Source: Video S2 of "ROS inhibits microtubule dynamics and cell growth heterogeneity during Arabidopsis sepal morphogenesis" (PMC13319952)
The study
The authors compare wild-type Arabidopsis thaliana with ftsh4-5, a null mutant for a mitochondrial protease, already known to have high reactive oxygen species and sepals of variable size and shape. They study cell growth and cortical microtubules in developing sepals.

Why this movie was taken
To watch microtubules directly in living sepal cells, probably at floral stage 5. Microtubules carry GFP-MBD (greyscale). Top row, blue label: wild type; bottom row, red label: ftsh4-5; five panels per row, apparently separate samples. Frames are maximum projections, one every 5 min, registered, so edges may shift; one wild-type panel is black by the last frame. The clock (h:min) runs from 00:00 to 01:05. Scale bar 4 µm.

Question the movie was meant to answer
How do microtubules in each genotype behave over about an hour, in individual microtubules and in overall arrangement within a cell?

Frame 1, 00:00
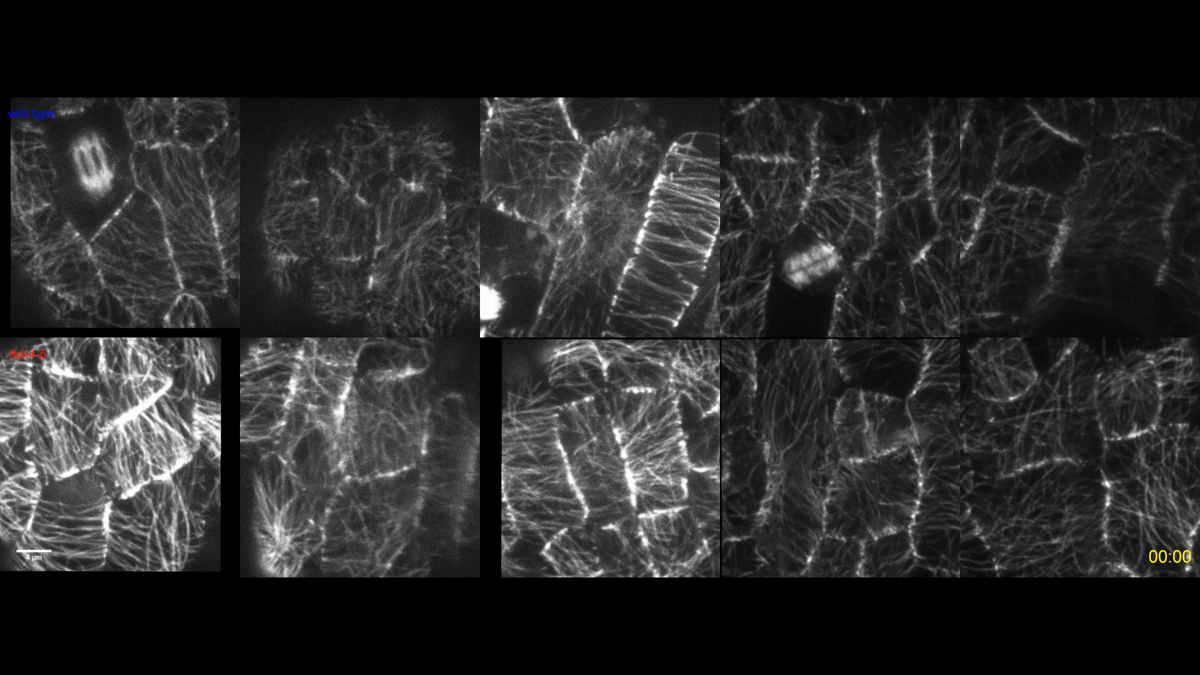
These are epidermal cells of young sepals, and GFP-MBD coats their microtubules. In growing plant cells, cortical microtubules lie just under the plasma membrane and guide cellulose synthase. Aligned arrays therefore favour cellulose laid down in one direction and restrain growth along it. Individual microtubules grow, shrink, meet and bundle or are severed within minutes, while the array as a whole can hold or turn over hours. The movie asks whether losing FTSH4, and the mitochondrial disturbance and high ROS that follow, alters either behaviour.

At the start, neighbouring cells in both genotypes already differ. One wild-type cell carries nearly parallel bundles across its long axis, beside a cell with a finer, criss-crossed mesh. In *ftsh4-5*, some cells have ordered transverse arrays, one tall cell has microtubules running along its length, and others have oblique, crossing or fan-like ones. Bright borders are probably side-wall microtubules stacked by the projection. Two wild-type cells are dividing: their microtubules are gathered into striped barrels, a spindle or young phragmoplast, and their cortex is nearly empty. A third wild-type cell may be dividing too: a very bright, compact body, cut off by the edge of the view, lies in an almost bare cell. In one transverse mutant cell, the end of the cell shows only diffuse signal, perhaps unpolymerised or out-of-plane reporter.

Mutant arrays look brighter in places, but expression and focus could explain that, and one frame says nothing yet about stability.

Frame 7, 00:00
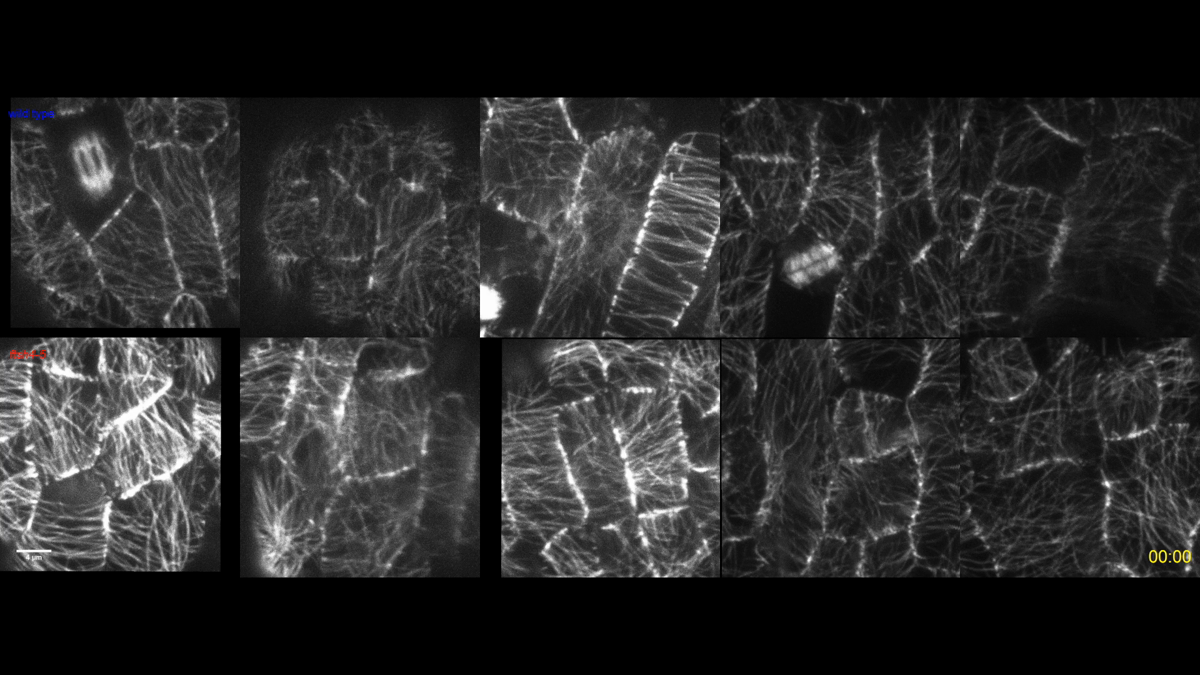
The sepal cells show no change because no biological time has passed: the clock still reads 00:00, and every cortical array and both division barrels match the earlier view in each genotype. This stillness is therefore not evidence of stable microtubules in wild type or *ftsh4-5*, nor of a stalled division.

The real test starts at the next 5 min time point. In other Arabidopsis epidermal cells, microtubule plus ends grow at several micrometres per minute, so a single microtubule could cross one of these roughly 10 µm cells, or vanish, between time points. The series should thus reveal which bundles and overall orientations persist better than it can follow individual growing ends.

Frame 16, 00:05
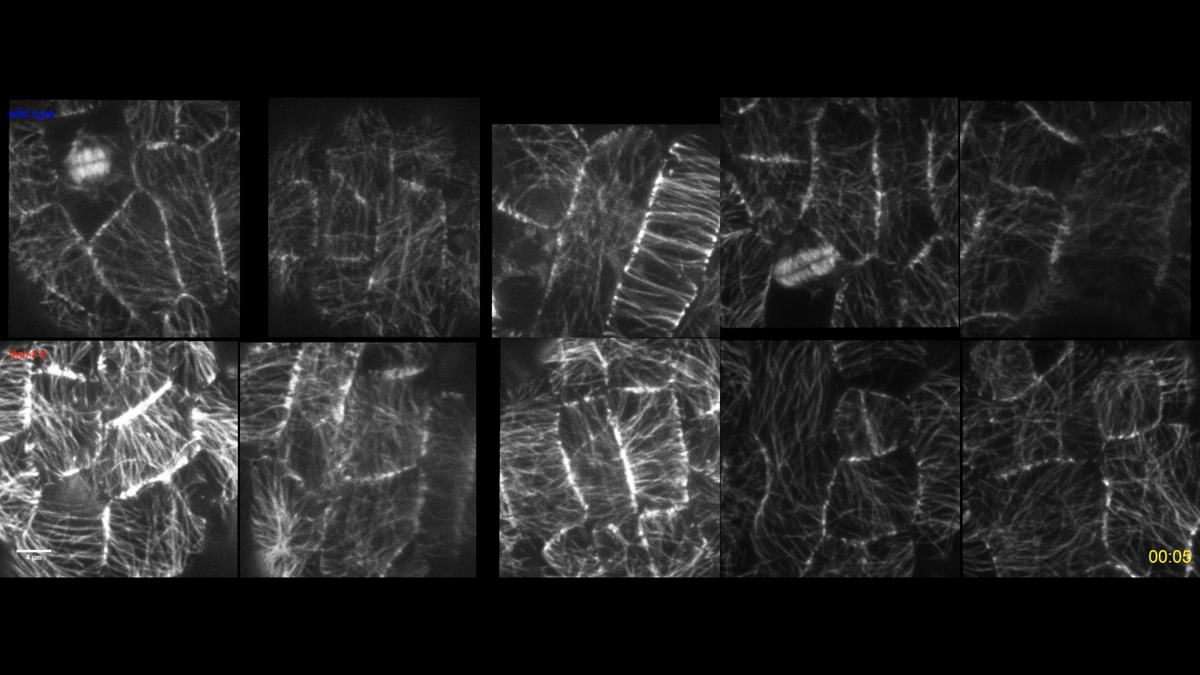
The two dividing wild-type cells have moved on through cytokinesis. In one, the long barrel, striped along the division axis, has become shorter and squatter with a dark line across its middle. It was therefore probably an anaphase spindle that is now reorganising into a phragmoplast, the array that carries vesicles to the forming cell plate. The other barrel, already split by a dark midline, has widened along that plane from about 6.5 to 8 µm, as expected of a phragmoplast growing outward toward the side walls. This settles the earlier spindle-or-phragmoplast question: one cell was probably in each state.

In interphase cells, many fine microtubules no longer match between time points, in both genotypes, which fits turnover, though focus shifts contribute. The overall patterns hold: the wild-type cell with parallel transverse bundles keeps its array, and the mutant's fan persists. One small *ftsh4-5* cell carries a bright straight line joining two opposite walls, sharper than at the start, when it was already there; it is perhaps a recent cross-wall that is now in better focus. No genotype difference in stability can be claimed yet.

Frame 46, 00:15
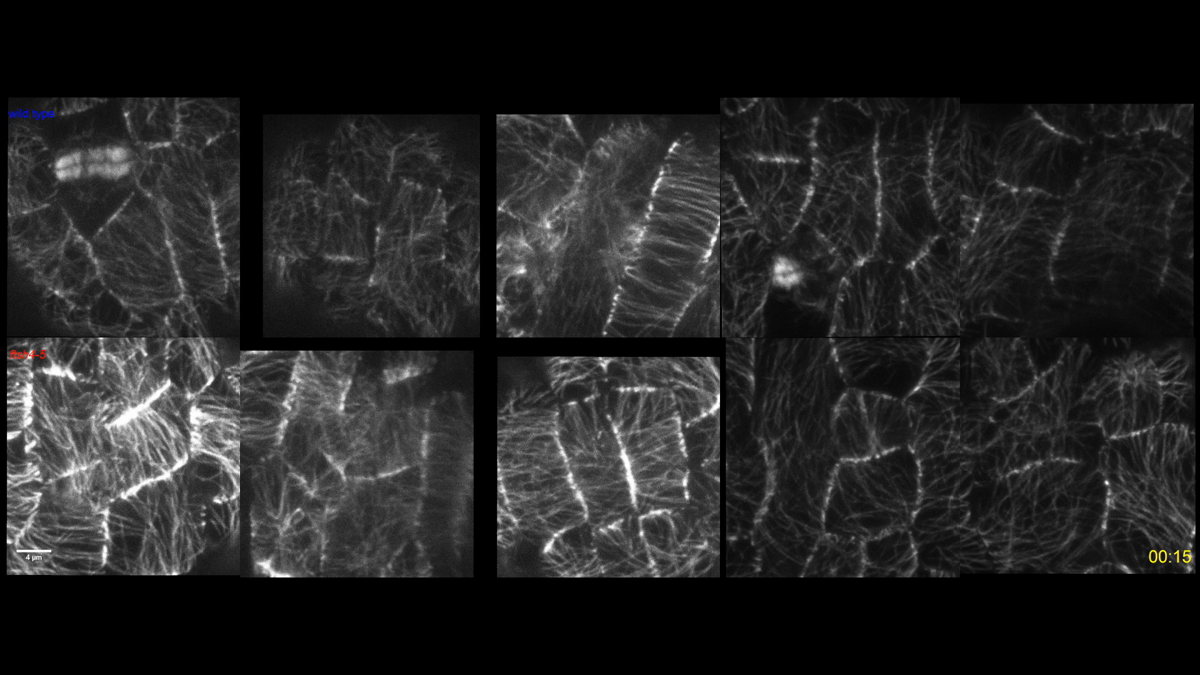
The two wild-type divisions are now at successive steps of cytokinesis. The younger phragmoplast has widened from about 5 to nearly 9 µm, its halves still flanking a dark midline, so it is carrying plate assembly outward. The older one thins in its middle by 00:10, then keeps only one bright end at 00:15. In other plant cells, phragmoplast microtubules disassemble at the centre while the array persists at its edge (PMC11074315). This cell has therefore probably finished along most of its plate and retains microtubules on the last side, although tilt could hide part of the array. The possible third division's bright body is out of view, and a haze with scattered bright patches now occupies its bare cell.

Among interphase cells, the wild-type parallel array stays transverse, but its bundles are fainter and hard to match individually, suggesting turnover within a kept orientation; a focal shift, which blurs its neighbour, may contribute. In *ftsh4-5*, the well-focused transverse arrays also hold, while the fan has loosened. The tall mutant cell keeps its lengthwise array. The line in the small mutant cell is still in place from wall to wall, with different microtubules on its two sides, which favours a cross-wall over a passing bundle. Genotypes still do not clearly differ.

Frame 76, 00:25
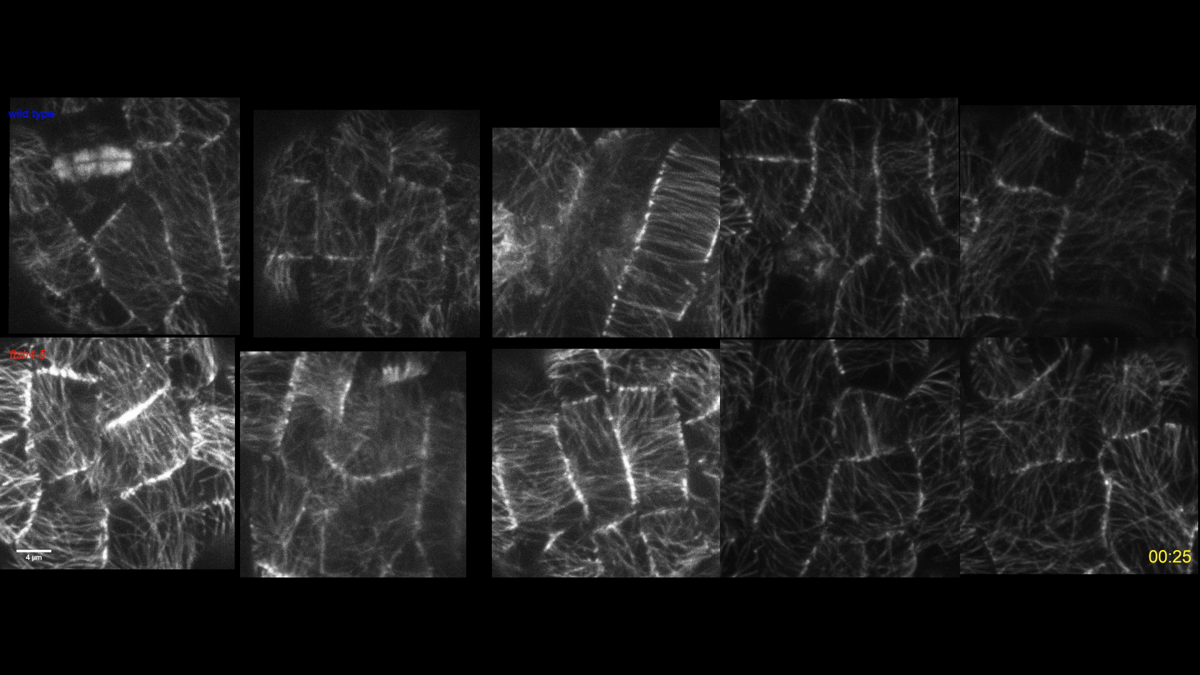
The older wild-type division has apparently finished. Its last bright phragmoplast remnant is gone by 00:20, replaced by faint, disordered microtubules on both sides of the plate plane. The phragmoplast has therefore probably disassembled in under 5 min, and the daughters are probably rebuilding cortical arrays that have no clear direction yet. The possible third division shows a similar dense, streaky mesh in its formerly bare cell. The younger phragmoplast stays near 9 µm wide, with slightly thinner halves; rapid widening has slowed, perhaps because the plate is nearing the side walls.

In the ordered wild-type cell, transverse bundles remain nearly parallel although their spacing changes and an oblique one appears near one end. Orientation again outlasts individual bundles. *ftsh4-5* transverse arrays hold equally well, but the tall mutant cell does not: its parallel lengthwise microtubules become sparse and criss-crossed by 00:20, and only part of the alignment is back at 00:25. Its microtubules stay equally sharp, so this is probably true reorganisation, with lengthwise polymers lost and crossing ones added within 5 min.

The small mutant cell's line persists, so a cross-wall lined by microtubules is the likelier reading.

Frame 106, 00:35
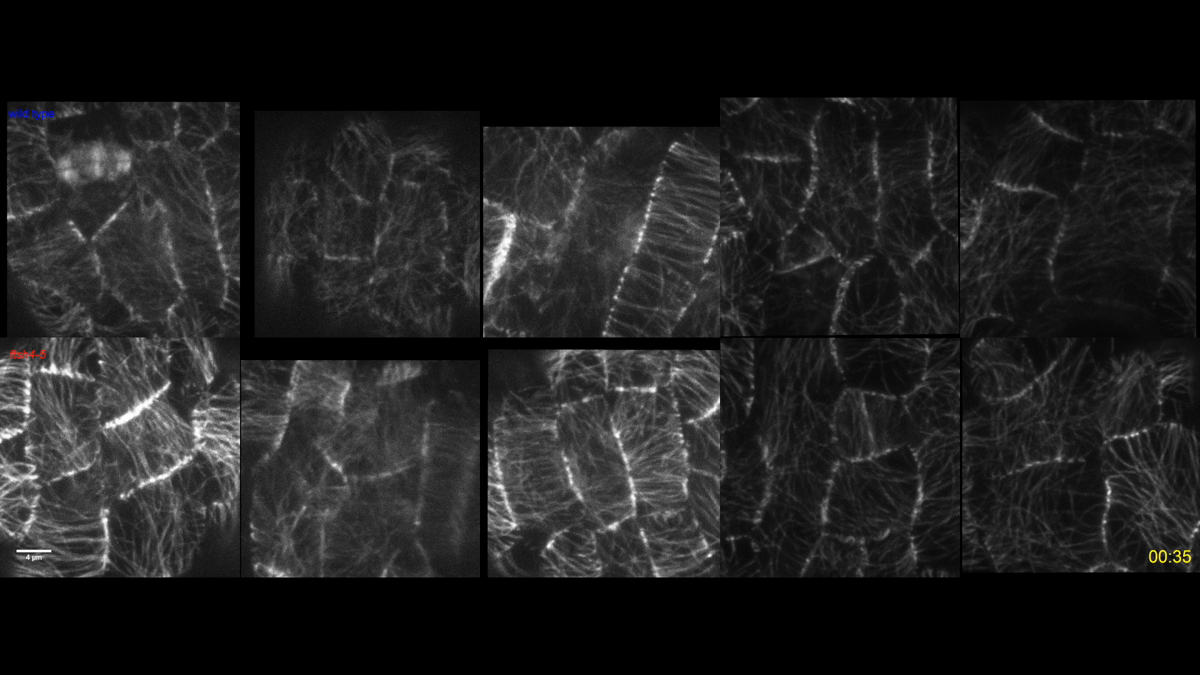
The younger wild-type phragmoplast is no longer widening and is probably being dismantled. It stays close to 9 µm across, but its continuous comb of microtubules has broken into blurred clumps with dim gaps, as expected once the plate beneath has matured. At the older division site, the disordered mesh is replaced by 00:30 by a beaded line joining neighbouring walls along the old plate plane, probably the new cross-wall bordered by microtubules, though focus may have revealed it. In the third wild-type cell, the dense mesh gives way to a bright band about 9 µm long where no wall was seen before. After a bare cortex and then a mesh, a new wall lined by microtubules is likelier than a preprophase band, but an old side wall coming into view remains possible.

The wild-type transverse array keeps its orientation while oblique microtubules multiply toward one end. In *ftsh4-5*, the tall cell is regaining its lengthwise alignment. A broad mutant cell does the reverse: its shared oblique direction disappears by 00:30, leaving a crossing mesh. In another, aligned oblique microtubules become partly crossing within 10 min, although its image also softens, beside a neighbour that stays transverse. Local reorganisation thus occurs in both genotypes.

The small mutant cell's line stays in place, as a wall should.

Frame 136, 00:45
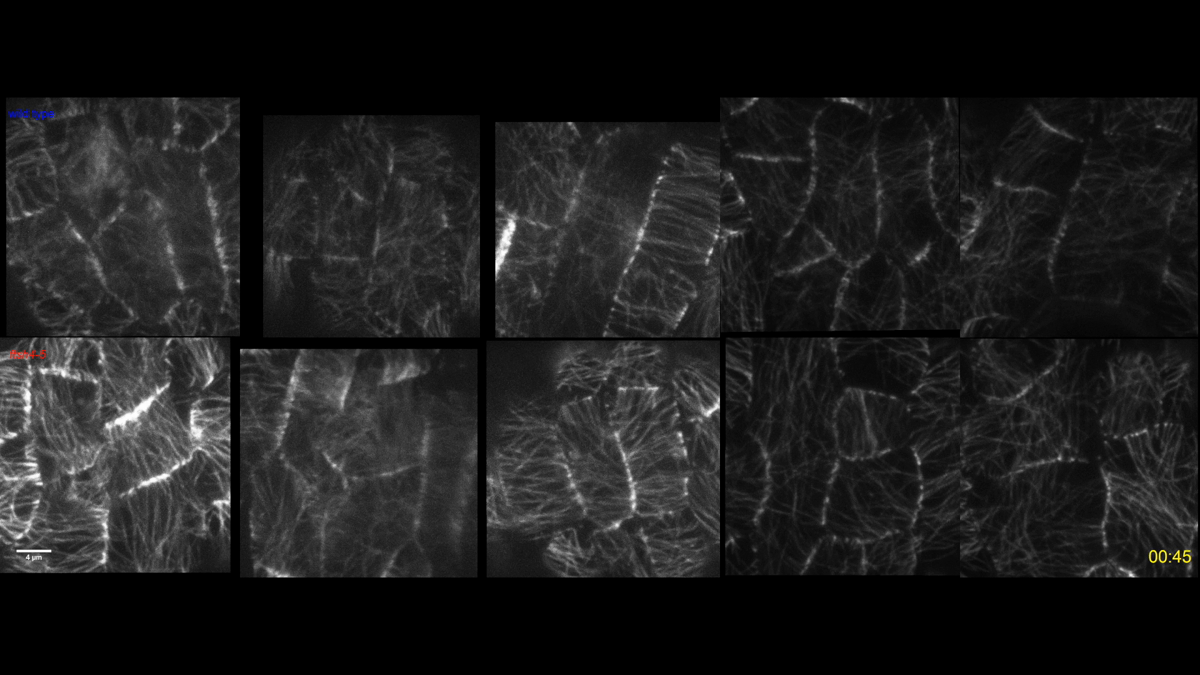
The younger wild-type phragmoplast has finished dismantling. By 00:40 its clumps draw into a rounded, blurred cluster and a smaller remnant at one side wall, and only a diffuse haze remains at 00:45 with no comb or midline. Having stopped widening near 9 µm, it has probably completed its plate and released tubulin for new cortical arrays. The rounded cluster could be microtubules regrouping around daughter nuclei, but focus is also drifting.

In the third wild-type cell, the bright band stays in place, a little narrower, and no spindle follows, so microtubules along a wall are much likelier than a preprophase band.

In the ordered wild-type cell, transverse bundles persist along most of its length while one end becomes an open, crossing mesh. One *ftsh4-5* cell is similarly divided, as it has been from the start: microtubules lie nearly lengthwise near one end and transversely at the other. Its neighbour keeps transverse bundles in one half and oblique ones in the other. The tall mutant cell is again well aligned along its length, while the broad one still has no common direction. Arrays are thus reorganised cell by cell, and within parts of a cell, in both genotypes, and neither clearly loses its arrays faster.

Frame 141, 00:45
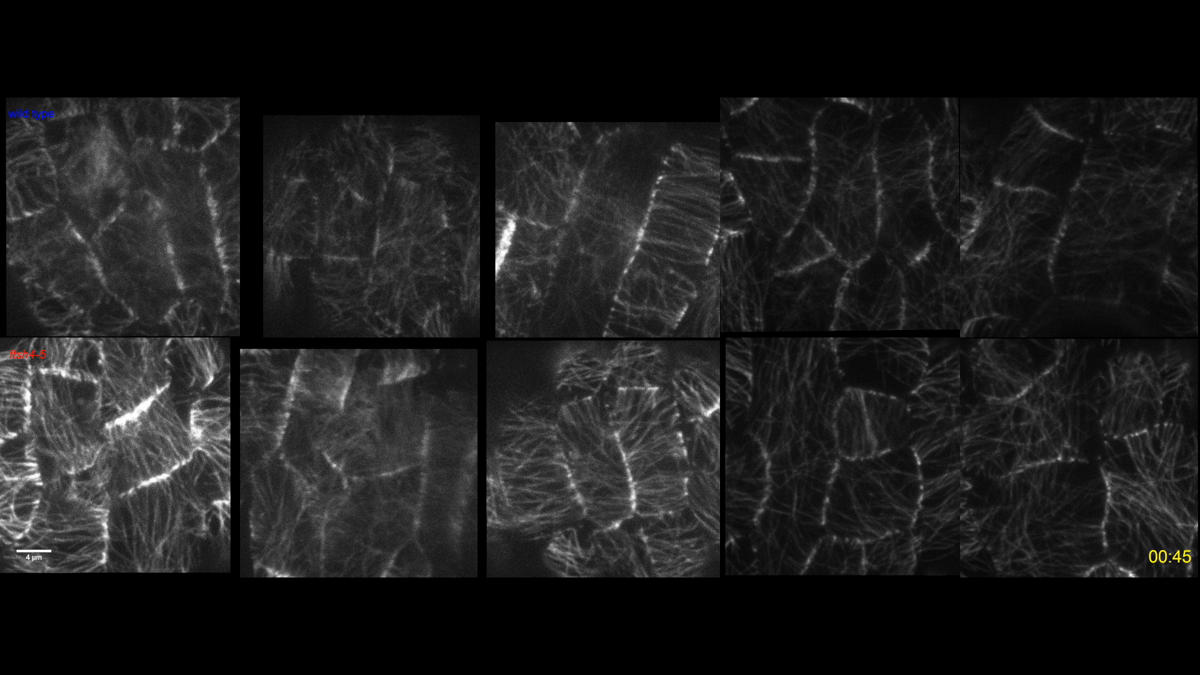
The sepal cells show no new behaviour because this is still the same 00:45 time point: each cortical array, and the diffuse haze where the younger wild-type phragmoplast was dismantled, is unchanged in both genotypes. The stillness therefore says nothing about microtubule stability in *ftsh4-5*, nor about a pause in rebuilding the wild-type daughters' cortex.

The remaining 20 min can test whether the split arrays last. If the crossing mesh at one end of the ordered wild-type cell, or the lengthwise microtubules in the upper part of the mutant cell, spreads into the transverse region, the cell is probably reorienting its whole array. If the boundary stays put while individual bundles change, each region is probably holding its own direction, perhaps through local stress or cell geometry, neither of which this movie measures.

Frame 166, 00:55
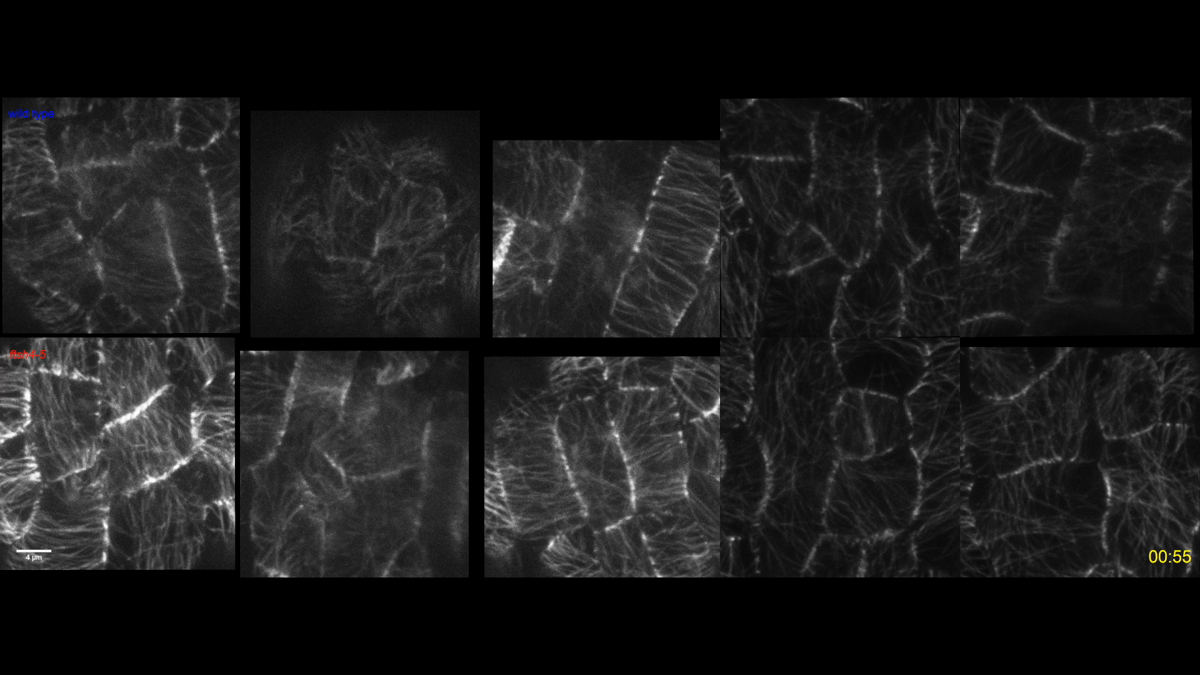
The younger wild-type division has probably left a new cross-wall. By 00:50 the diffuse haze at its dismantled phragmoplast has separated into two disordered clouds of microtubules, one on each side of a dark gap, as expected if each daughter is rebuilding its own array. By 00:55 a line about 8 µm long joins the side walls along that gap, close to the phragmoplast's final width. Cortical microtubules lining the new wall would explain it, though refocusing may have revealed it.

The mixed arrays are not being converted wholesale. In the ordered wild-type cell, the crossing mesh at one end resolves by 00:50 into fewer, more parallel, oblique bundles, while the rest stays transverse, so disorder has not spread. The split *ftsh4-5* cell shows only a sparse, hazy crossing mesh, which loss of focus may explain, whereas its neighbour keeps a fan above more transverse bundles. The broad mutant cell is regaining order in a new direction: oblique microtubules now lean the opposite way from those at the start. Local order can thus change within 5–10 min in both genotypes, probably through selective growth, bundling and loss.

The small mutant cell's line is still there, with its own array on each side, so it is probably a cross-wall between two daughters.

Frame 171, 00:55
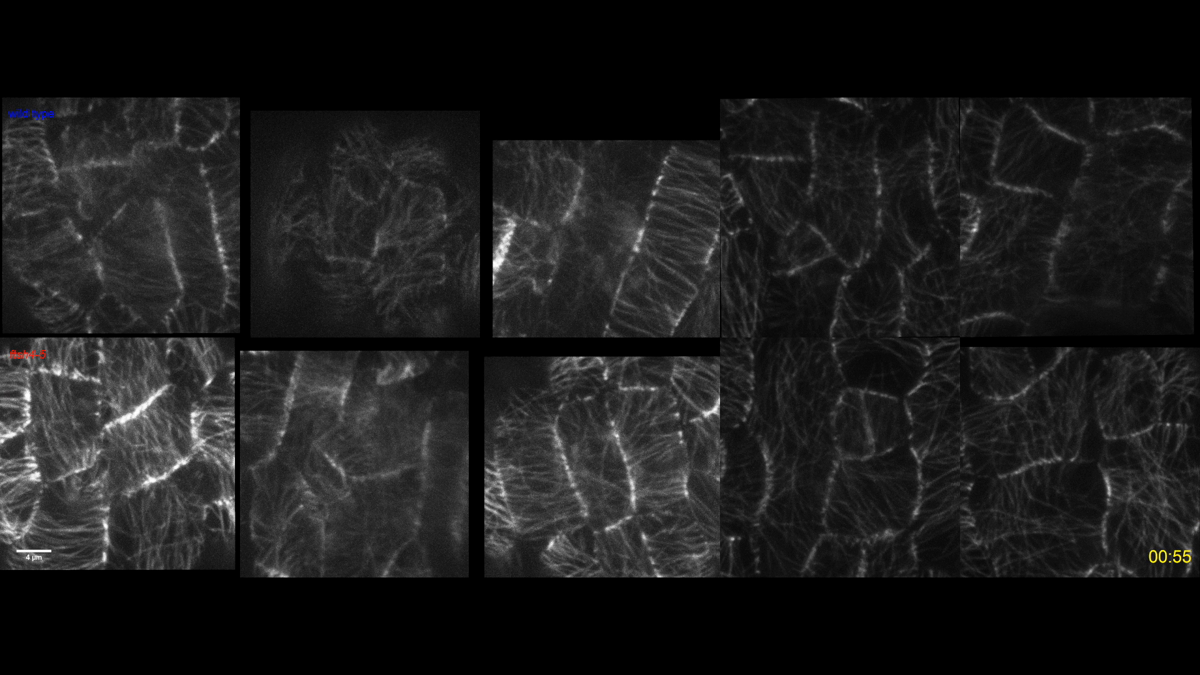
The sepal cells show no new behaviour because this is still the 00:55 time point: every cortical array in both genotypes, and the line marking the probable new wild-type cross-wall, is unchanged. The stillness says nothing about microtubule stability in *ftsh4-5*.

The held view does show that neighbouring mutant cells keep separate orientations: two adjoining cells carry steep, roughly parallel microtubules, while cells beside and below them carry transverse bundles, with the direction switching at the shared walls. Each cell is therefore probably setting its own array direction, as the ordered wild-type cell does beside its less ordered neighbour. The last 10 min can test whether the probable wild-type cross-wall persists, as a real wall should and as the small mutant cell's line already has, and whether the broad mutant cell holds its new direction.

